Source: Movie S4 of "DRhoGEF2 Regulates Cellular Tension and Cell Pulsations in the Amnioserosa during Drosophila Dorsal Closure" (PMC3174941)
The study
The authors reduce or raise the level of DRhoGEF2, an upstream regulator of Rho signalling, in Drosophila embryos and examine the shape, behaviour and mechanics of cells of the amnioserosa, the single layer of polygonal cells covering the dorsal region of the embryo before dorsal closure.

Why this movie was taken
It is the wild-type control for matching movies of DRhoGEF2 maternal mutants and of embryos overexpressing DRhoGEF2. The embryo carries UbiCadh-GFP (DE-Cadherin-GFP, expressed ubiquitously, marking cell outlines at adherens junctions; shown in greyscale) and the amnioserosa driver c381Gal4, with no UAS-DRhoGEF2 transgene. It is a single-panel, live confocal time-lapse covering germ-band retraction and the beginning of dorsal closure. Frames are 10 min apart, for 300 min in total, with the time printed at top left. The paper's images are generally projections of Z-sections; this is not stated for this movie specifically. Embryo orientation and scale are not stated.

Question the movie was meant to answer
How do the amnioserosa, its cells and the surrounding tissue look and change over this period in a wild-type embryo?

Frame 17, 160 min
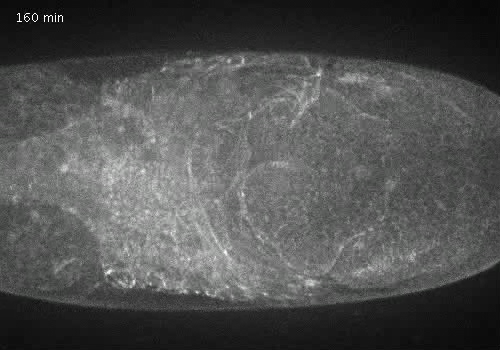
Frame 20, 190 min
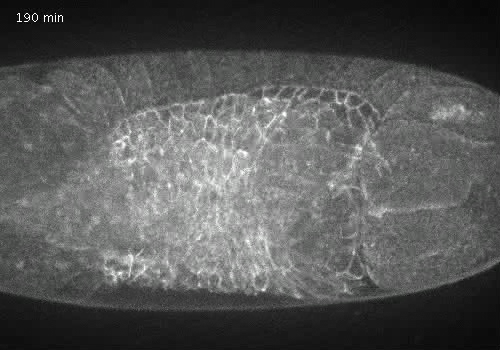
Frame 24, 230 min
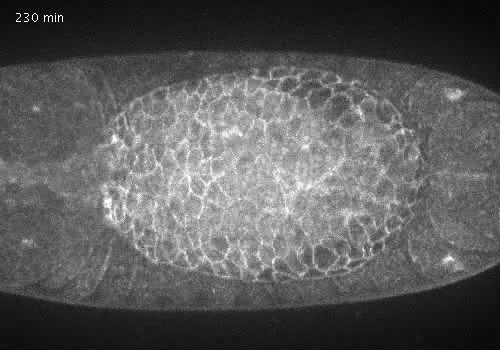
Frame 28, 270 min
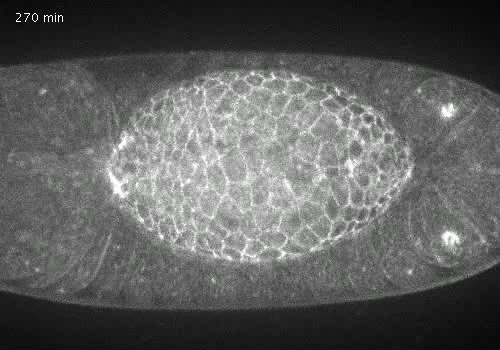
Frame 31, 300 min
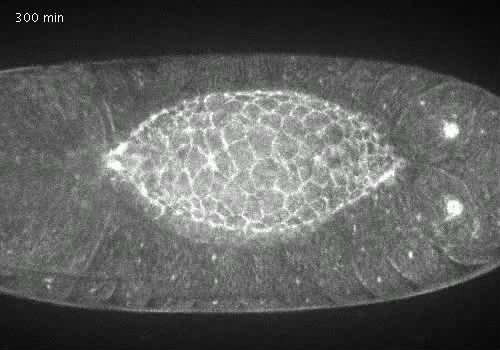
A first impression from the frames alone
Central cells seem to keep or gain apical area while the whole sheet shrinks. Seen: the exposed sheet narrows strongly, yet central polygons at 280-300 min look at least as large as those resolved at 240-250 min. They have thin, dim DE-Cadherin outlines, while marginal and corner cells are small with bright junctions. The notes report uneven size but not that central cells may fail to shrink. Inference: early area loss could come almost wholly from peripheral and corner cells, or from their being covered, with the centre held or stretched by contracting neighbours. Missing junctions in early frames would make early cells look too large, so that error would hide rather than create this trend; missed dim junctions late would create it.

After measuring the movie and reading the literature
Fly amnioserosa appears to shrink unevenly
In one normal fly embryo the middle of the sheet covering the back probably shrank more slowly than the whole sheet as closure began, and in a second embryo the cells by the posterior corner shrank most while cells farther away, at the edge as well as inside, mostly kept their size.

The needed tests are mostly missing: no dense tracking of S4, no z-data, no epidermal marker, and one sharp wild-type movie. What follows is limited to two embryos.

In S4, from 270 to 300 min, the exposed sheet falls to 0.67 of its area. A central landmark patch falls to 0.82, jitter interval 0.72-0.93, and the largest central registration window also gives 0.82. Smaller windows do not all agree: multiplying their steps gives 0.61 at the exact centre, 0.67, 0.73, 0.74 and 0.98, so only 3 of 5 shrink less than the sheet. The last step has poor correlation, and easy synthetic controls do not settle that. I therefore put a slower middle at about 65%. The centre is not fully spared.

Both central traced cells exceed the sheet ratio and all three off-centre cells fall below it, but only one cell's interval excludes the sheet ratio. Growth of that cell could be pulsation or misidentification. Untracked polygon sizes depend on smoothing, and at the coarsest the centre is flat while the margin rises. Dim central outlines are a small effect. An assumed cylindrical correction widens the difference between flanks and centre.

S1 resolves junctions at 30 s. Posterior-corner cells shrink in 9 of 9 (summed 0.51); 9 of 10 lateral marginal and 8 of 14 interior cells keep at least 0.9 (summed 1.02 and 0.90). Area retention rises with distance from the posterior tip (Spearman 0.85, 31 cells, one embryo). This supports loss concentrated at that corner, but goes against a simple centre-versus-margin rule. Embryo tilt, corner diving and label loss at the tip could inflate it. S4's corner was not measured. In S6 the posterior window grows rather than shrinks, but its sheet area was not measured; S5 and S3 give no test.

The paper's Figs 1 and 3 show small corner cells and larger central ones; the passages searched do not compare loss by position. Figs 2 and 4-7 remain unopened. Among papers opened, the nearest reports delamination at the posterior canthi and anterior half, with early posterior caspase activity; another excludes borders and canthi from analysis. The likely verdict is a partly measured case of a known regional difference. Contraction versus covering, and stretching of the centre, are untested.

A decisive test would track all cells of several dorsal wild-type embryos at 1 min or faster on curvature-corrected surfaces with an epidermal marker.

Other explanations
1. Uniform shrinkage plus registration or landmark error in S4: about 25%. For: the exact-centre small window gives 0.61 and another 0.67. Against: the patch and the largest window give 0.82.
2. Marginal cells covered by epidermis, not contracting: cannot be excluded, about 30% as a substantial contributor; no marker. In S1 visible corner cells do become smaller, but tilt or diving of the corner could mimic this.
3. Foreshortening by curvature as main cause: about 10%. On an assumed 128 px circular section, read in one mid-sheet column, arc losses are 36% and 35% in the flanks and 19% in the centre, against projected 30%, 29% and 19%, so correction widens the difference.
4. Missed dim junctions: real for polygon counts, which depend on smoothing; less relevant to the patch and registration. About 10%.
5. Aliased pulsation: likely for single S4 cells such as B. In S1 the 8 min averages exceed the roughly 200-400 s pulses of Fig 3A'.
6. S1 label drift: overlays were checked only at frames 1 and 75; several small labels at the corner tip are absent from the last overlay, by ingression, covering or swallowing, so some corner ratios may be wrong.
Rivals overlap and do not sum to 100%.

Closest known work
Nearest: PMC12402285 (passages opened). Same: the posterior canthi and anterior half lead in delamination; most posterior cells show caspase activity early, most central cells stay low later. Differs: no tissue-wide area loss by position in the passages read.
PMC10775355 (passages opened): excludes border and canthus cells as complex boundary effects and notes additional ingression at canthi and beside the epidermis. Differs: no central-versus-peripheral comparison in those passages.
PMC4656187 (passages opened): mean cell area lies above its template because marginal cells are under-sampled. Same: central cells larger. Differs: a sampling note.
PMC3208594: no relevant passage; PMC3997421: no match. PMC3296024 was not open.
Left as new: at most a measured gradient of area loss from the posterior corner in one embryo, not seen in the passages read.

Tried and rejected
Global threshold outline dropped dark posterior cells and included glow; replaced by edge-following. Watershed sizes not used as main evidence, since they depend on smoothing and the coarsest setting goes against the claim. In S1, cells 24, 37 and 40 were dropped for abrupt area jumps; cells 33 and 36 passed that filter but were left out of the 31-cell correlation (their ratios, 1.04 and 0.39, fit the same trend). S6 local factors over frames 45-51 multiply to about 1.08 centre, 0.96 left and 1.16 right, so its posterior side does not shrink; I had called this no net closure, but the S6 sheet was only viewed, not measured, and no null was run.

